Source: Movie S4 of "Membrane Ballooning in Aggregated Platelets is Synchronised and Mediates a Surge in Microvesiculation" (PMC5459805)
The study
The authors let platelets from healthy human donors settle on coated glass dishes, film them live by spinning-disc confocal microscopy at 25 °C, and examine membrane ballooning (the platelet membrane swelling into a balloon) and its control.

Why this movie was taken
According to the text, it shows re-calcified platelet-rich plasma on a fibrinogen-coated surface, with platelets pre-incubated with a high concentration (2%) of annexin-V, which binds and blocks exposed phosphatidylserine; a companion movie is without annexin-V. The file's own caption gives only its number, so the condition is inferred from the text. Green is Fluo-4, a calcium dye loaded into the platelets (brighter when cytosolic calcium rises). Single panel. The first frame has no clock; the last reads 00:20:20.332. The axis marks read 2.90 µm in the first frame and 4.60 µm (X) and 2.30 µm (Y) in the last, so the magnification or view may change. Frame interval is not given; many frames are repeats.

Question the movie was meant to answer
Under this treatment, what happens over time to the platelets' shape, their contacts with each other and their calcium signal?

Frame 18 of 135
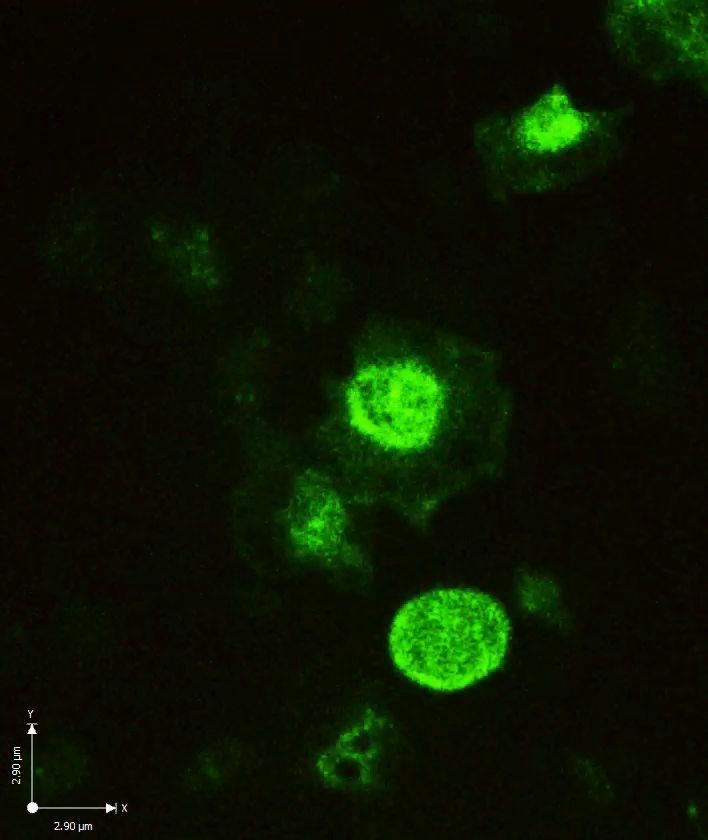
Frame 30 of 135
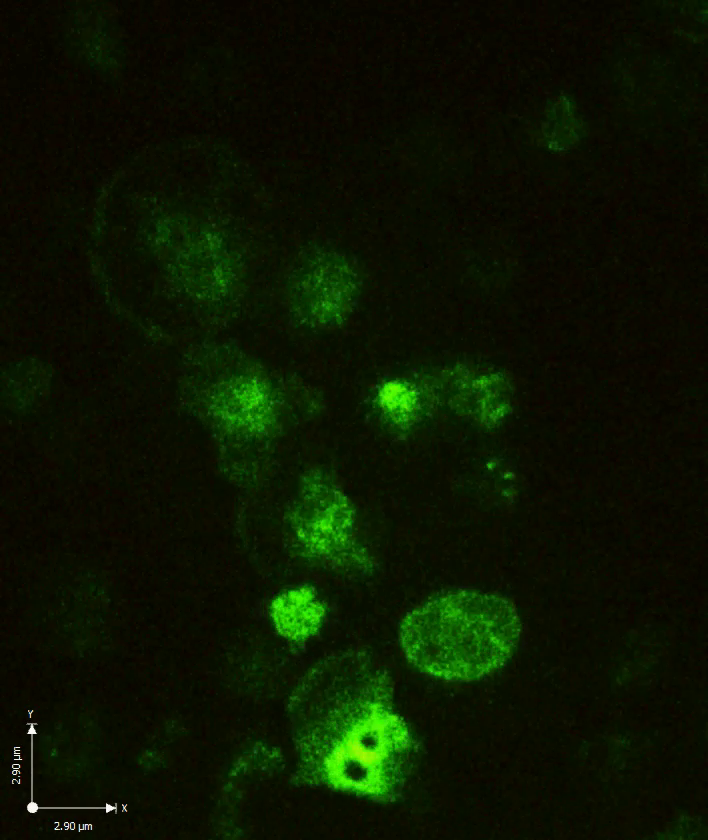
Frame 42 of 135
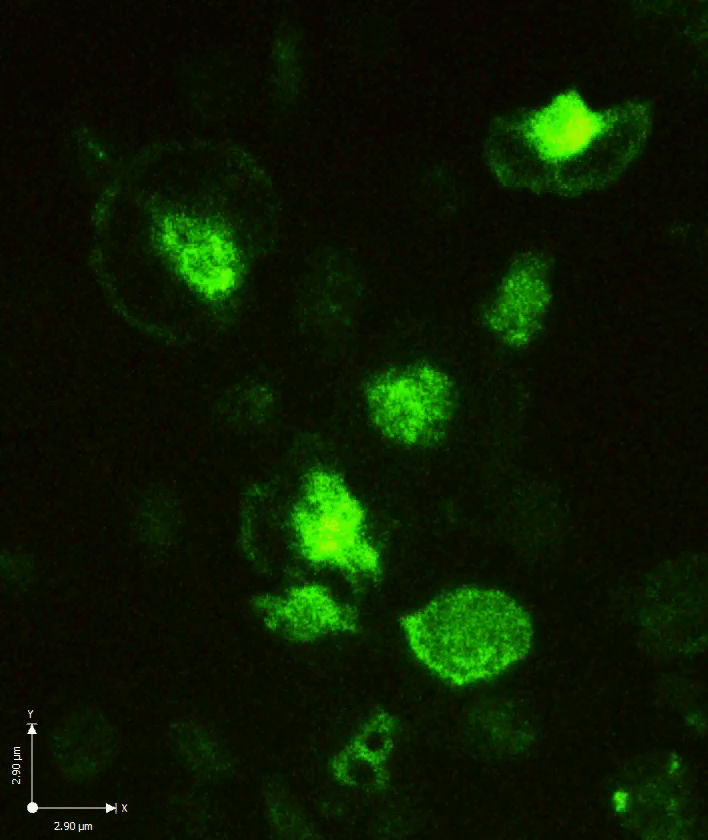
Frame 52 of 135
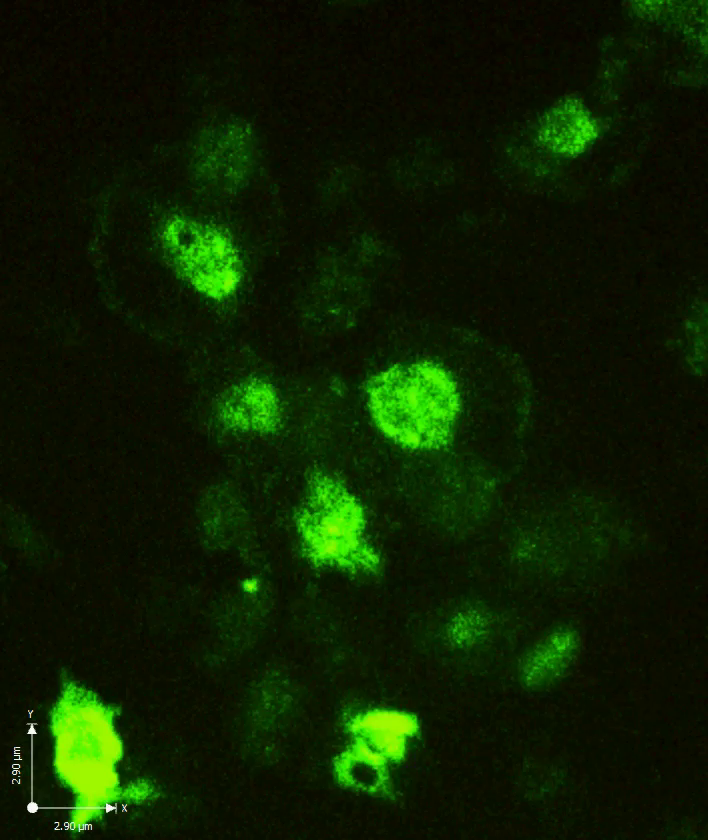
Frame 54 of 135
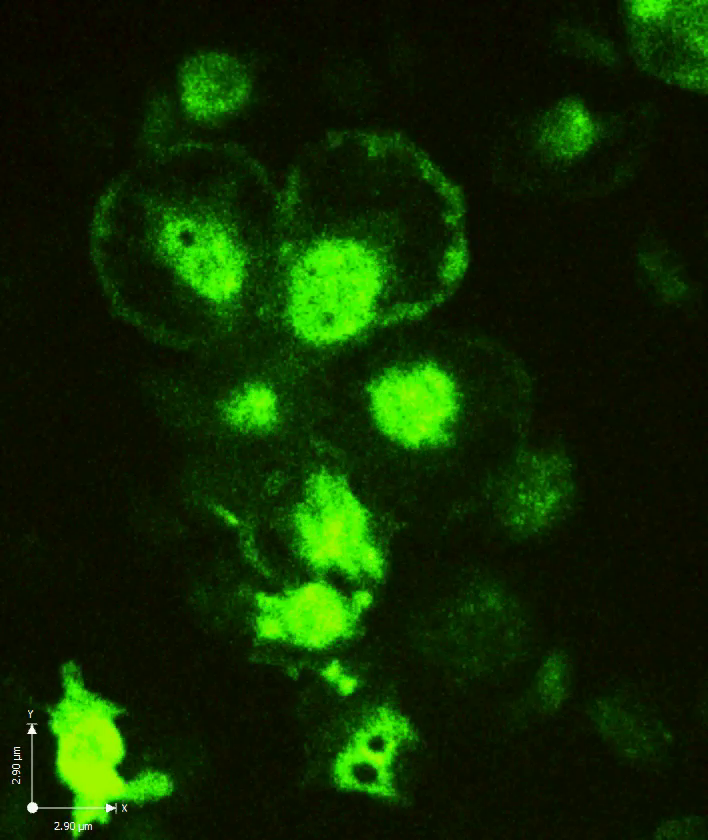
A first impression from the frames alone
Large rim-bright rings with an off-centre or small body could be thin standing balloons, filled and emptied of calcium signal, rather than flat lamellae. Frames: a faint round halo is already present around the upper platelet at 4. At 54 it is a bright-edged ring about 6 to 7 µm across, with a dark interior and the dense body against one side, and similar arcs return at 66, 76, 84, 107 and faintly at 118. The upper-left ring is closed and smooth from 12 onward. Knowledge: spread platelets can have a thick actin-rich edge, but a ballooned platelet cut in section can also show a pale round compartment beside a dense body. Inference: the notes favour lamellae because size is stable and signal follows calcium. Stable size does not exclude a balloon formed before or early in the recording. If these are balloons, platelets with blocked phosphatidylserine can carry them while calcium still falls back repeatedly, which is unlike the usual sustained-calcium picture.

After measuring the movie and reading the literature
Round halos are most likely flat, spread platelets
Two platelets carry faint round halos about 6 micrometres wide that light up with each platelet's own calcium signal; the paper marks one of them as ordinary flat spreading, and neither looks like the dye-filled balloons in its companion movies, but their height was never measured.

A platelet on fibrinogen can flatten into a thin sheet, or its membrane can swell into a balloon. The deciding tests, height, membrane and actin, cannot be run on this one-colour 2D movie, so what follows weighs indirect evidence on two platelets in one movie.

Both halos are real. The upper-left ring is 5.95 µm across with no size trend; the upper one is 5.6-6.3 µm when clearest. Each brightens with its own body (detrended rho 0.44 and 0.59), while the two rings do not vary together (0.11), so a shared focus or display change is not the cause. One weak link of each ring to another cell remains. Both bodies fall back between many peaks.

Neither halo has the profile of a filled balloon. In the outer part of the halo the inside is dimmer than the edge in 44 of 45 upper-left and 12 of 12 usable upper images, against 0 of 12 balloons from the companion movies. The plainly spread right-hand neighbour shows the same in 21 of 25 images, so a bright edge is what a sheet can give. The upper margin also turns scalloped by frames 76-86.

Several results go the other way. Measured nearer the centre, only 14 of 45 upper-left images are dimmer inside than at the edge, probably because the body lies in that band; the outer band was chosen after seeing this. The upper halo is darker inside (0.38) than the neighbour's sheet (0.86). The upper-left outline is unusually circular and the upper body off-centre. The control balloons were all dye-filled, whereas dye-poor balloons exist (S2; Fig 6E) and had no usable control. The paper does not say whether this movie is a slice or a projection.

The source paper has already named the structure. Fig 3B-iv is this field near frame 83/84; an arrow lies on the upper platelet and the legend calls it lamellipodial spreading. The upper-left halo has no arrow. The text reports no ballooning with annexin on fibrinogen, though the chart draws about one balloon per aggregate. Spreading on fibrinogen is established, and another group states that balloons require sustained calcium.

Seen: two fixed-size halos whose brightness follows their own cells. Inferred: that they are flat. Observation confirmed; balloon reading not supported. Flat spreading about 86%, dye-poor balloons about 9%. What is new is only a per-cell measurement.

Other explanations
(a) Thin standing balloons with dye-poor contents: about 9%. For: round outline, off-centre body, very dark interior; annexin-outlined or dye-poor balloons exist (Fig 6E; S2 discs); the Fig 3B chart draws a small non-zero balloon count with annexin. Against: scalloping, neighbour's similar edge, the paper's label. Passing platelets overlie the footprint or rim at 52, 110 and 122, but their depth is unknown, so this is weak.
(b) Procoagulant-spread membrane left after ballooning: about 4%. For: the paper's Fig 1A shows a round spread platelet with a central balloon. Against: that one is red with annexin and lacks a bright green body; these bodies keep spiking. No annexin channel is shown here.
(c) Artefact of focus, compression or display: about 1%. Repeats and blocky images (14, 18) exist, but size is fixed and the rings are mutually uncorrelated.

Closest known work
Nearest: PMC5459805 (opened, text read in part), which labels one of these two cells lamellipodial spreading. Left as new: only the per-cell measurement that the ring brightens with its own body and keeps its size; no new biology. PMC7281675 (opened, passages): lamellipodial spreading on fibrinogen in a fraction of platelets; same shape class, no calcium dye or annexin block in the passages read. PMC6717295 (opened, passages): states sustained cytosolic calcium is required for balloons; different trigger (histone H4). PMC6012506 (opened, passages): ballooning and procoagulant spreading as separate steps on collagen, compared in mouse platelets. PMC7472438 (opened, passages): lamellipodia and balloons assessed separately on collagen.

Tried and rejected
First radial analysis had a badly placed sector for the upper ring; redone. My first profile contrast used eight hand-picked strong frames and an inner band; over all detected frames that band did not hold for the upper-left halo (14 of 45 below 1), so I moved to an outer band, chosen after seeing this, and re-measured the balloons in it. Whole-frame drift gave outliers, so a smooth hand-set drift was used. S2 green is thresholded and could not test faint rims. Hollow balloons had no positive control.

